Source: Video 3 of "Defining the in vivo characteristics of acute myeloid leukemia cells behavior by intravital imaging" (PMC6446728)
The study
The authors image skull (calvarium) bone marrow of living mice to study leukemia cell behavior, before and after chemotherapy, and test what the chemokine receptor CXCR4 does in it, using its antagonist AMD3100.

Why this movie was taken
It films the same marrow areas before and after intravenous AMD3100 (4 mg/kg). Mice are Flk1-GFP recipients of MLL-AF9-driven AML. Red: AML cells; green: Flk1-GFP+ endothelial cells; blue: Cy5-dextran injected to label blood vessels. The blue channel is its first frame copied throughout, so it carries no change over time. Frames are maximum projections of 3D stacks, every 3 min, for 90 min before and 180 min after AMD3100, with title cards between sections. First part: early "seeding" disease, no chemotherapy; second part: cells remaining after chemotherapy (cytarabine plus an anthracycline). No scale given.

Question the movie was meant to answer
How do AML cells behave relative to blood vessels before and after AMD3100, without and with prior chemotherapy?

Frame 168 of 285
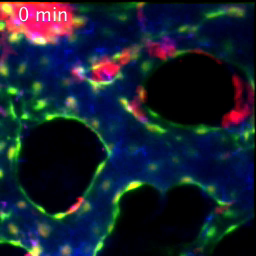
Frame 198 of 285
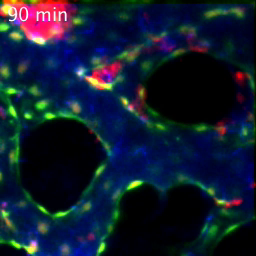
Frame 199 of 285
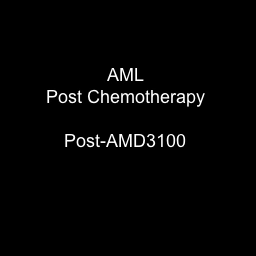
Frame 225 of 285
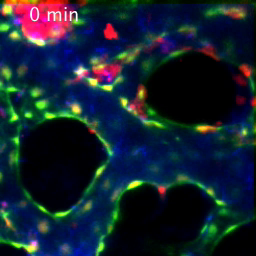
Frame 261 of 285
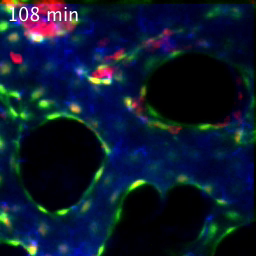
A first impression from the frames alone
The immobile 'survivor' groups carry dextran as well as AML signal, unlike mobile cells. Frames: in the first stack, when dextran is truly contemporaneous, the mass and the small-pocket group mix AML and dextran signal. Cells at the oval pocket's far end and on the neighbouring wall carry AML signal almost alone. The wedge keeps a granular texture and one bright punctum for the rest of the movie. Known: marrow macrophages take up dextran and dying cells, and chemotherapy creates debris. Inference: part of the apparently protected population may be phagocytes holding AML protein, which would explain immobility and indifference to AMD3100 without any niche. Live cells lying over vessel space would look similar.

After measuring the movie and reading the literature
Magenta tint does not single out resting cells
After chemotherapy some resting leukemia clusters look magenta, as if they held a blood tracer, but two of the three groups that later moved away or dispersed had as much of this tint as two of the three resting groups, so the tint probably reflects colour leakage and overlap more than scavenger cells; one large resting mass has extra signal that the movie cannot explain.

The decisive tests, single planes, single-colour controls and macrophage markers, are not available, and only one post-chemotherapy field at one time carries a true dextran image. What follows narrows the reading; it does not settle the cause.

In this marrow field a large mass and smaller groups of leukemia-labelled cells stay while others move. The first reader saw dextran colour in the stationary groups and not in mobile cells, and suggested they may be phagocytes.

The tint is real, but it does not separate staying from leaving. Against marrow at the same distance from cavity edges, blue excess per unit red is 0.26 in the mass, 0.106 in the pocket and 0.114 in the wedge, which stay; and 0.148 in the purple patch, 0.137 in the lower-wall cell and 0.016 in the far-end crescent, which leave or disperse. Two of three departing groups match two of three staying ones. Two results go against me: the crescent is almost free of blue, and the mass exceeds every other group.

Red cells in general carry some blue. Transient red pixels in frame 168 do so with slope 0.089, reached by 0 of 500 shifted controls and fading within about an hour as cells move, although 6 of 15 single blobs are negative. In movies whose blue is live, blue follows moving red in 7 of 7 segments at 0.122-0.196, T-ALL included; compression gives 0.008-0.031 in 8 of 8 copied segments. Leakage plus projection over dextran-filled vessel is the simplest reading, about 60%; true uptake by moving cells is not excluded. The mass remains open: its red is saturated, so extra leakage and real dextran cannot be told apart.

Some blue-bright puncta look like separate resident cells. In two video 5 clusters blue persists (0.61-0.69) while red rearranges (0.35-0.41), and fixed red spots matching blue peaks occur in this movie's untreated field. Their identity is untested.

Immobility is partly confirmed: mass, pocket and wedge keep their pattern for 75 min (0.60-0.69), between crescent (0.23) and endothelium (0.90).

The paper shows these magenta clusters as AML (Figs 2e, 4a) and tracks single cells (Figs 1, 3) without discussing leakage or phagocytes. Label transfer to macrophages is known (PMC2726631; PMC8884913). What is left is a caution: blue in these clusters should not be read as dextran without controls.

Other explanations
A. The staying groups are largely phagocytes holding AML protein. FOR: 3 of 3 staying groups are stable for 75 min; mass has excess blue and bright puncta; crescent lacks blue. AGAINST: pocket and wedge have no more blue per red than patch and wall cell, which leave; video 5 clusters rearrange. About 10% for pocket and wedge, 20% for part of the mass. 
B. Live AML cells projected over dextran-filled vessel. FOR: maximum projection; 3 of 4 groups have ordinary marrow blue. AGAINST: does not explain blue moving with red in live segments. Likely contributor; also explains why the crescent, at a bone cavity, is pale.
C. Moving leukemia cells really take up dextran. FOR: would also give coupled movement. AGAINST: similar in T-ALL and AML. About 10%; not excluded.
D. Compression crosstalk. AGAINST: 8 of 8 copied segments only 0.008-0.031.
E. Focus fluctuation. Green was a co-regressor; not fully excluded.

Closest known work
PMC2726631 (passages opened), nearest for the caveat: 5-10% GFP+ macrophages after label transfer from implanted marrow stromal cells. Same: host macrophages can mimic labelled cells. Differs: Matrigel plaques, not leukemia or live marrow.
PMC8884913 (passages opened): marrow macrophages take up AML apoptotic bodies and AML-derived mCherry. Differs: no chemotherapy or intravital tracking in the passages read.
PMC7336645 (passages opened): residual AML cells slow below 1 um/min after cytarabine, so slowness needs no phagocytes.
PMC5598545 (abstract opening only): leaky marrow vessels in AML.
PMC6446728 (source, opened). Left as new: only a caution about reading blue as dextran in this paper's movies.

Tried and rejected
Local-ring contrast, biased at bone edges, replaced by distance matching. First within-frame slope of 0.051 replaced by 0.089 with a shift null. A borrowed leakage coefficient of 0.15 cancels the group excess but is not relied on, because display gains differ. Falling pocket area as cells leaving: rejected, references fade. Cells seen at or past the pocket 87-108 and 150-165 min post-drug: origin cannot be told. Puncta in gaps between red cells: against, they have positive local red contrast.

